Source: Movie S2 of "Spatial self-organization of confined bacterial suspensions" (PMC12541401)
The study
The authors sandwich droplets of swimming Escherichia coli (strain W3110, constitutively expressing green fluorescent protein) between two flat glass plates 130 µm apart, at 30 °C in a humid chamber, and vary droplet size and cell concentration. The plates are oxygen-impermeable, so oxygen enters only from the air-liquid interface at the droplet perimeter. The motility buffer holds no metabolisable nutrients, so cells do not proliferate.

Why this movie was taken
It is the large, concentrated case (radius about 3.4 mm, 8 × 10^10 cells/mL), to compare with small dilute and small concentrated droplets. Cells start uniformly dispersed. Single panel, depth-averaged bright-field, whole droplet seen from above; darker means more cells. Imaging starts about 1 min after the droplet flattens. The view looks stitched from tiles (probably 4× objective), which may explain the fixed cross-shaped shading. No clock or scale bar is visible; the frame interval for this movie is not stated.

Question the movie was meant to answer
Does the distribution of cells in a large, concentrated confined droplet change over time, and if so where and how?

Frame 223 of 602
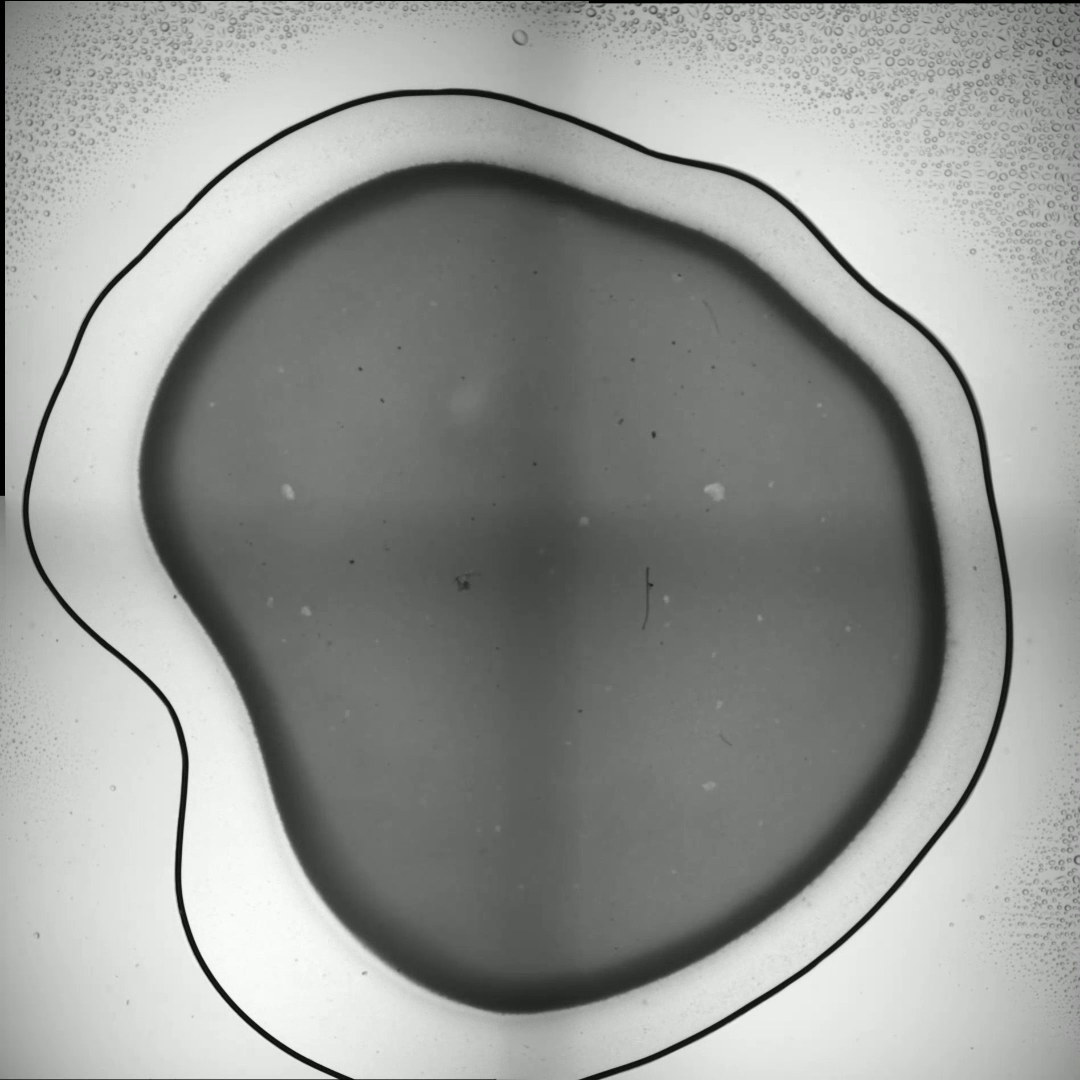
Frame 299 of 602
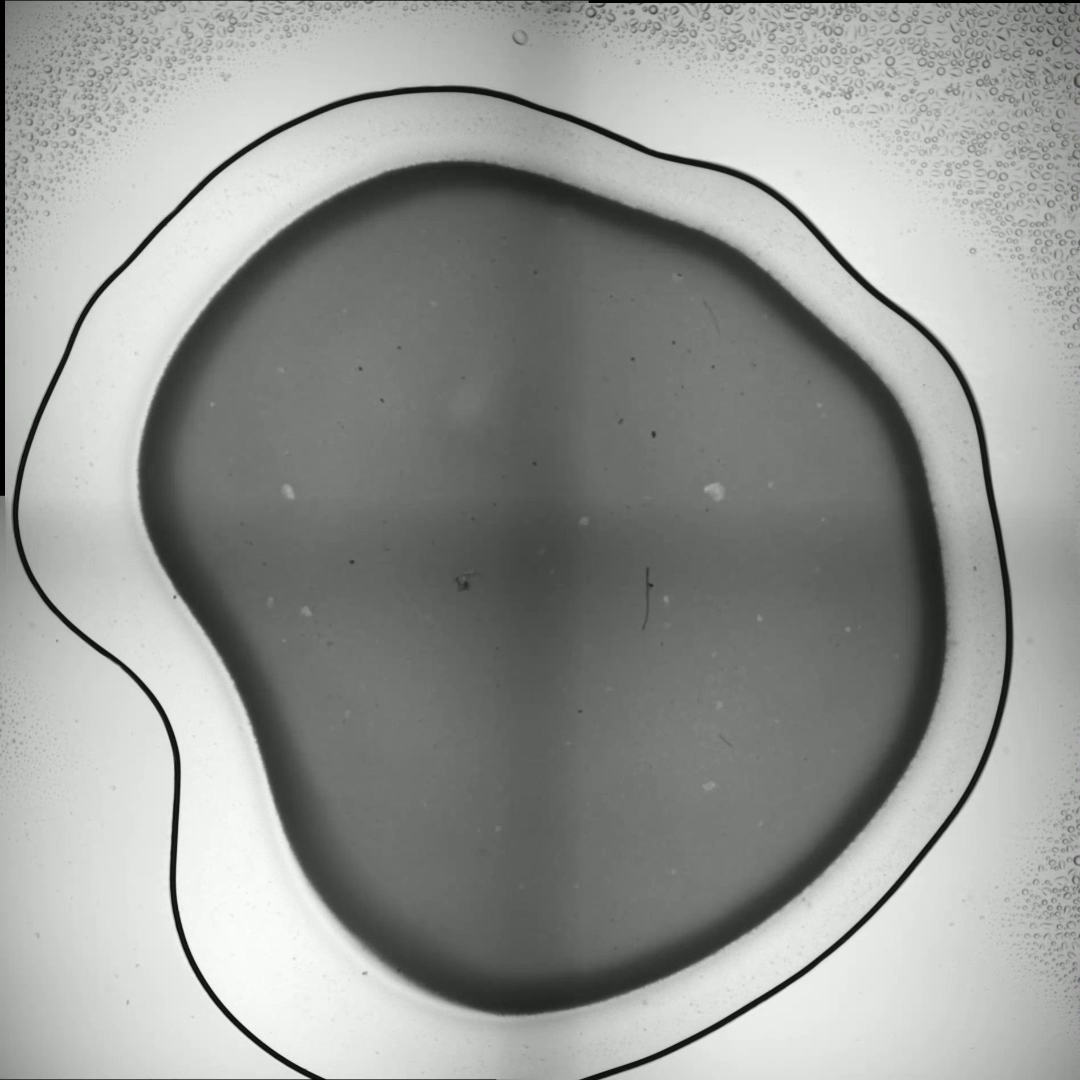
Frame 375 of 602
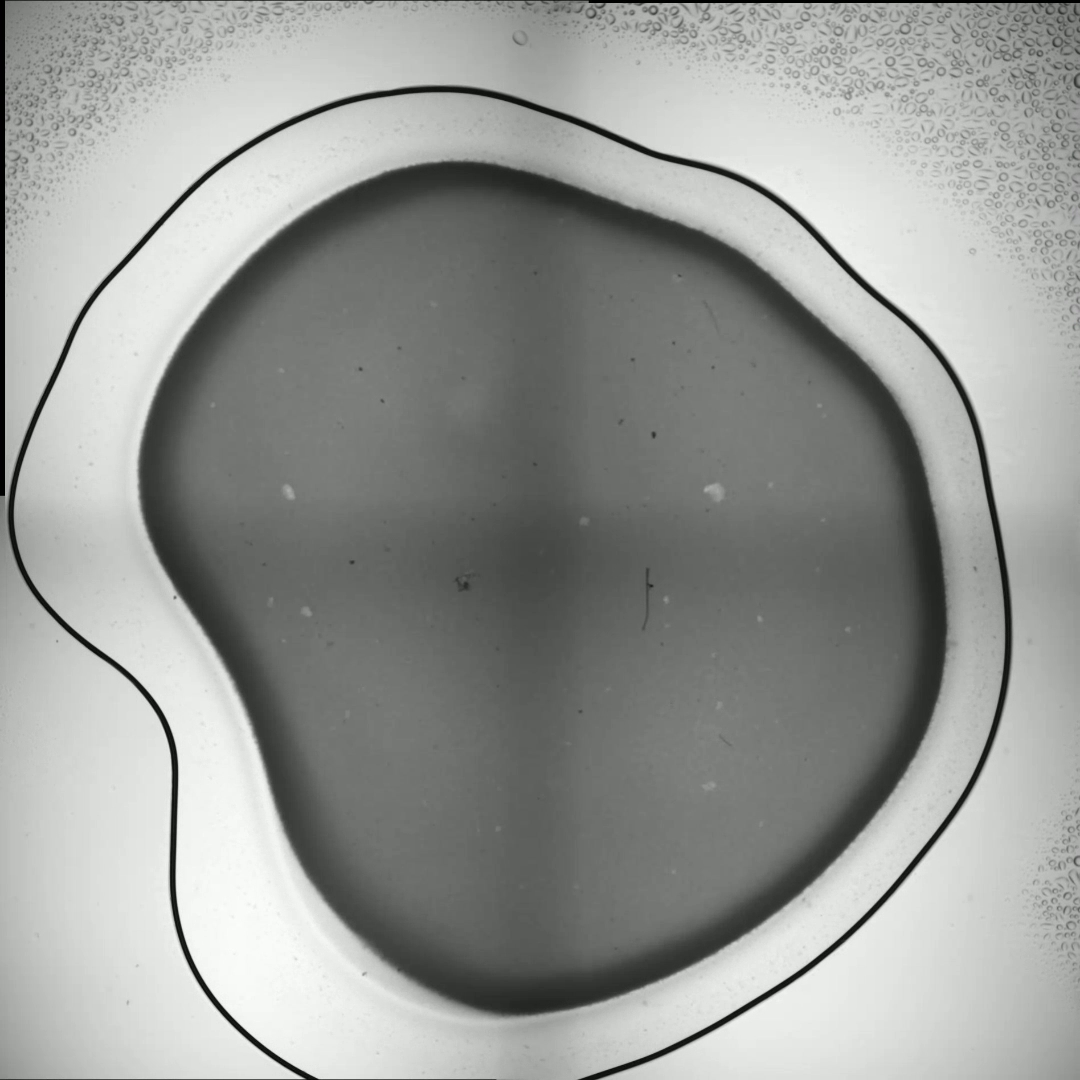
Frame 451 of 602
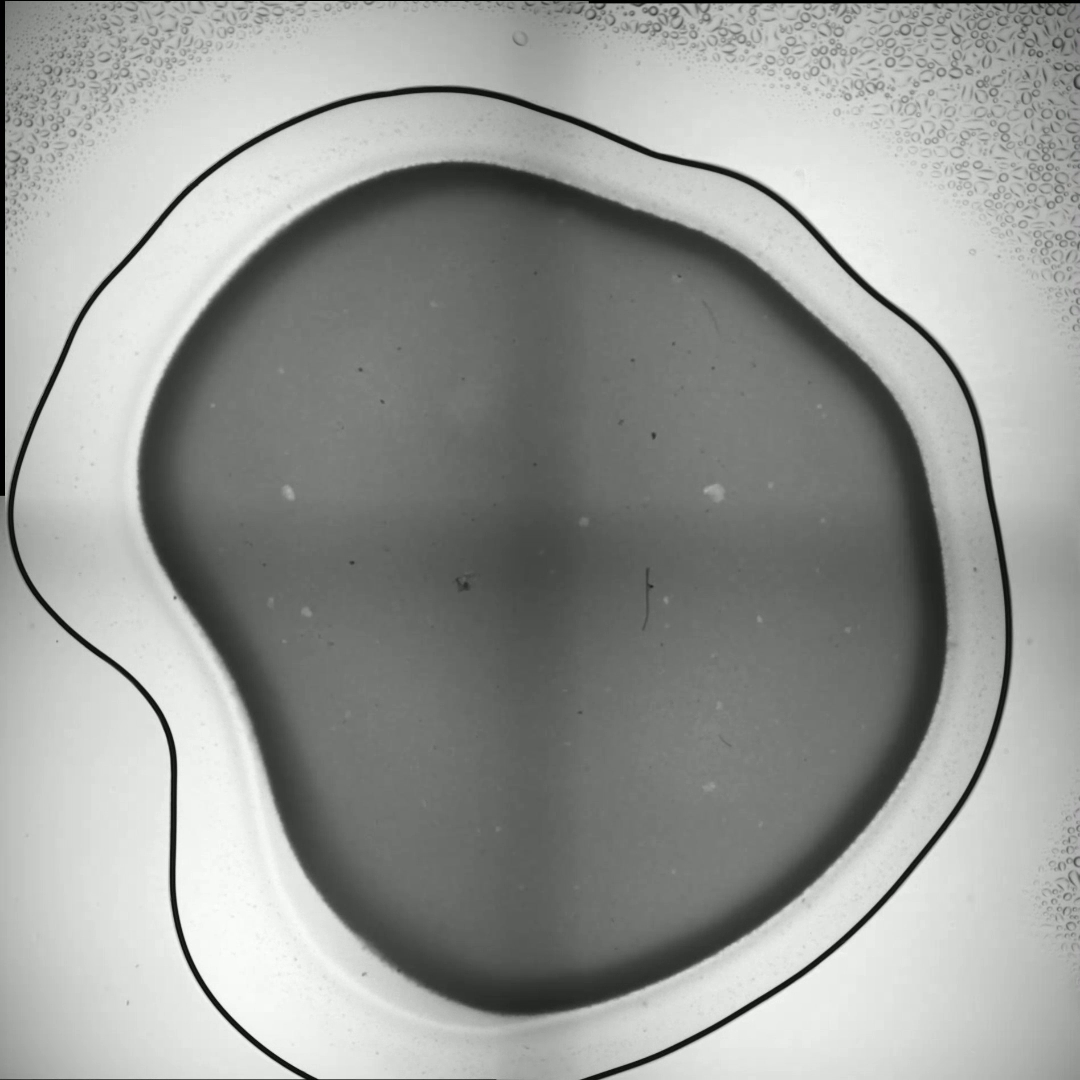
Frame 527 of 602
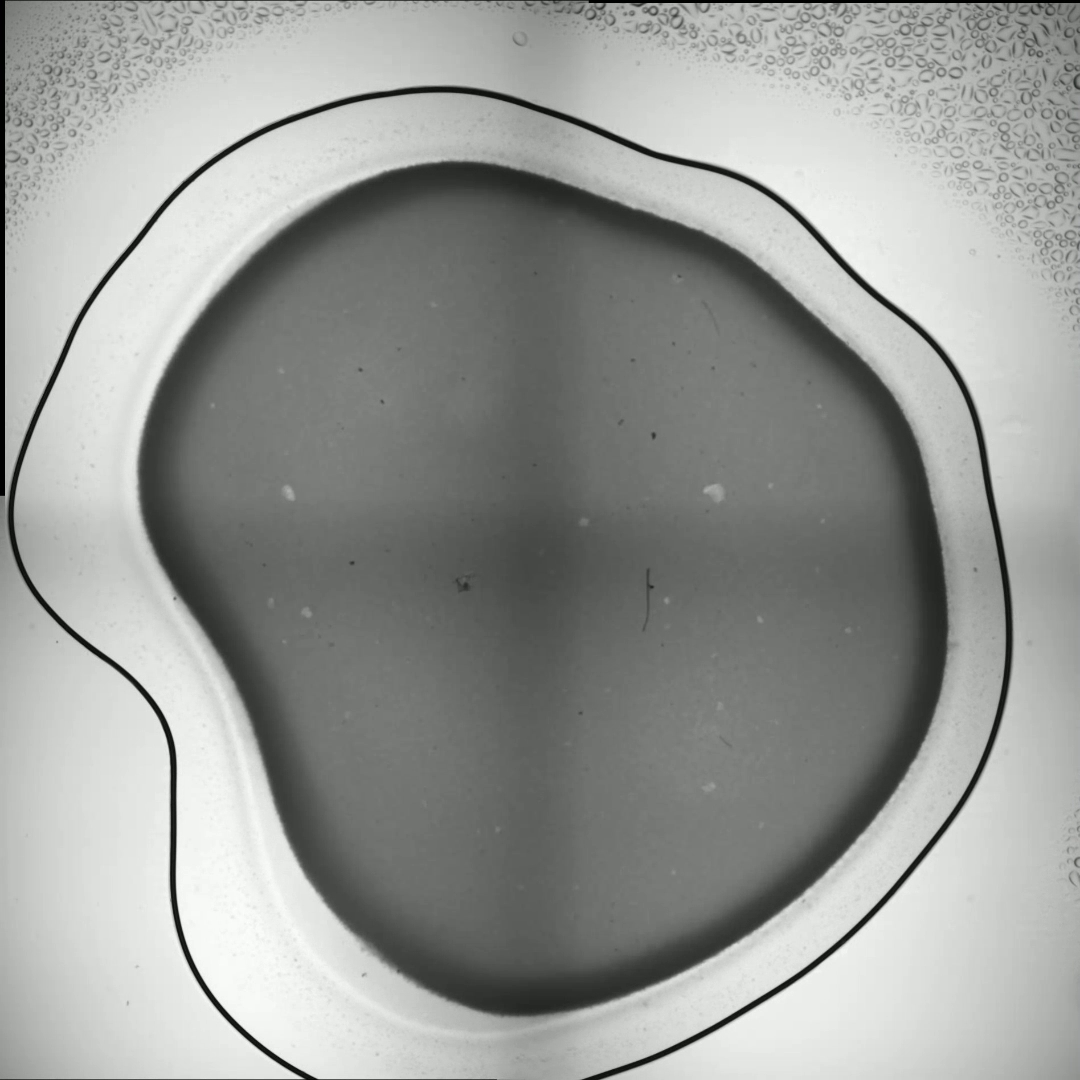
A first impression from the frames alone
A second cell-poor line detaches from the belt and travels outward, leaving a greyer strip behind it and a faint denser band ahead. Frames: a thin pale line appears beside a border that has almost stopped. By the last frame it lies up to about 0.33 mm out, with belt, grey strip, pale line, faint denser band and clear rim in sequence. It keeps moving after the nearby air edge has almost stopped, so concurrent spreading cannot explain all of it. Inference: it resembles the line in frame 1, so it may be a newly formed active/inactive boundary, set by respiration of cells that left the belt. The old belt would then be a relic of an earlier oxygen limit. The outer band could be slowing swimmers or an aerotactic band. The background mentions neither a second front nor an outward-moving one.

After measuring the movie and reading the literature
A second motility boundary moves outward from the core
On one side of a large drop of swimming bacteria (the only such drop filmed), hours after the still central mass had stopped changing, a thin clear line left its edge and crept outward, and behind its widest part the bacteria apparently went still, though oxygen was not measured.

What is missing comes first. This is one drop. Oxygen was not measured in it, single cells cannot be seen, and no second large drop was supplied.

Bacteria here breathe oxygen that enters only at the drop's outer edge. The paper shows that oxygen runs out deep inside, cells stop swimming, and a dense still core forms with a ring of swimmers around it. For large drops it says the core then stays at a steady size. The movie shows something more on one side.

From about frame 200 a pale line leaves the core's dense edge on the lower left and creeps outward; later and more weakly it does so on the upper left. It ends up to 48 pixels out, about 0.37 mm. The dense edge does not move, the stage does not drift, and the air edge stops near frame 343, yet the line travels 23 pixels more. It is absent in 8 of 8 directions checked on the narrow side.

The useful test was movement: flicker between frames. In movie S4 it separates swimmers from the still core. In the lower-left strip behind the line, flicker falls from 1.2-2.0 to 0.3-0.4, matching blank glass and the core, while at and beyond the line it stays about 1.3. This holds in 4 of 4 directions readable to the end, with a fifth partial. The loss of motion trails the line by 60-80 um. Fixed places then almost stop changing in greyness, and specks, probably clumps, build up mainly outside the line.

Some results go against this. In the narrower strip at 160-240 degrees, 4 of 4 windows show no still zone. Flicker right beside the belt stays up. Flicker is also low in parts of the clear outer rim, so low flicker alone does not prove stopped cells.

So the first reader's main idea is supported for the lower-left sector only: the line looks like the emptied zone beside a newly formed boundary where cells stop. The paper's Fig. S2 shows that anatomy at the original core edge. What is left as new is its late, outward, one-sided return. The text read does not mention it, Fig. 1E averages over angle, and the simulation does not show it.

Why it advances is untested. Less oxygen reaching the inner rim after the drop spread is the simplest reason, but the line-to-air distance varies two-fold and the line outlasts the spreading. Cells running out of stored energy, or creeping from the belt, remain rivals. An oxygen probe with fast imaging across the line, in several large drops, would decide.

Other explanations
1. Refraction or focus fringe (about 7%). Against: it detaches by up to 48 px, moves for about 400 frames, and separates zones of different flicker and speckle. For: no refocus was done.
2. Cells stop because stored energy runs out, or another non-oxygen cause (about 15-20%; this overlaps the main reading, since it also gives a motility boundary). For: Fig. 1D labels imply 600 min, Fig. S1 tests swimming to 5 h only. Against: a sharp, one-sided front starting at the core; weaker respiration should let oxygen further in (inference).
3. Cells or debris creeping out of the belt, or sedimentation, without local stopping (about 15%). For: the belt edge roughens late, flicker and speckle rise right beside the belt, and no dead zone was found at 160-240 deg. Against: the lower-left strip was active before the front came and still after.
4. Flow from drop spreading (about 3%). Against: motion continues after the air edge stops.
5. Video compression hiding weak motion. For: flicker steps globally near frame 460. Against: the dead zone grows diagonally with the line while nearby pixels stay active.
6. Outer darker band: aerotactic band, slowing cells, or early clumping; not separable here.

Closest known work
Nearest, opened: PMC12541401 (source). Same: depleted zone beside a boundary where cells stop for lack of oxygen. Differs: one primary core, steady or shrinking inward. Left as new: only the late, one-sided, outward-moving second line with a still strip behind it, in 1 drop.
Opened passages: PMC6299137, moving active-passive interface in Serratia swarms; the still cells are made by UV and the interface is eroded inward within about 1 min, not advanced by lack of oxygen.
Seen only as search abstracts, not opened: PMC6525433 (Azospirillum aerotaxis band model) and PMC5988668 (E. coli travelling bands); neither abstract describes a motility-loss front with a relic belt.
Five title/abstract searches found no second outward motility-loss front; older, closed literature is not covered.

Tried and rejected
Stage drift: rejected (at most 0.2 px). Saturation: late lower-left rim 99th percentile 247, maximum 250, so not clipped. Splice or reset: the air edge stops and small steps occur near frames 343-347, but the line crosses without a jump. Fixed oxygen penetration length: not supported as a constant distance. Not completed: rim-width correlation failed twice from code errors; the S4 second-ring profile test did not run, so absence there rests on frames and coarse profiles; S3 not analysed. Outputs of checks were cut off, so the 146 deg window, the last 138 deg row and some control angles were not read as numbers. Flicker at 160-240 deg showed no dead zone. Frame interval unresolved: Fig. 1D implies about 1 min per frame; Methods gives 1 frame/s and 0.04 frames/s for other scans, so 'hours' rests on Fig. 1D.

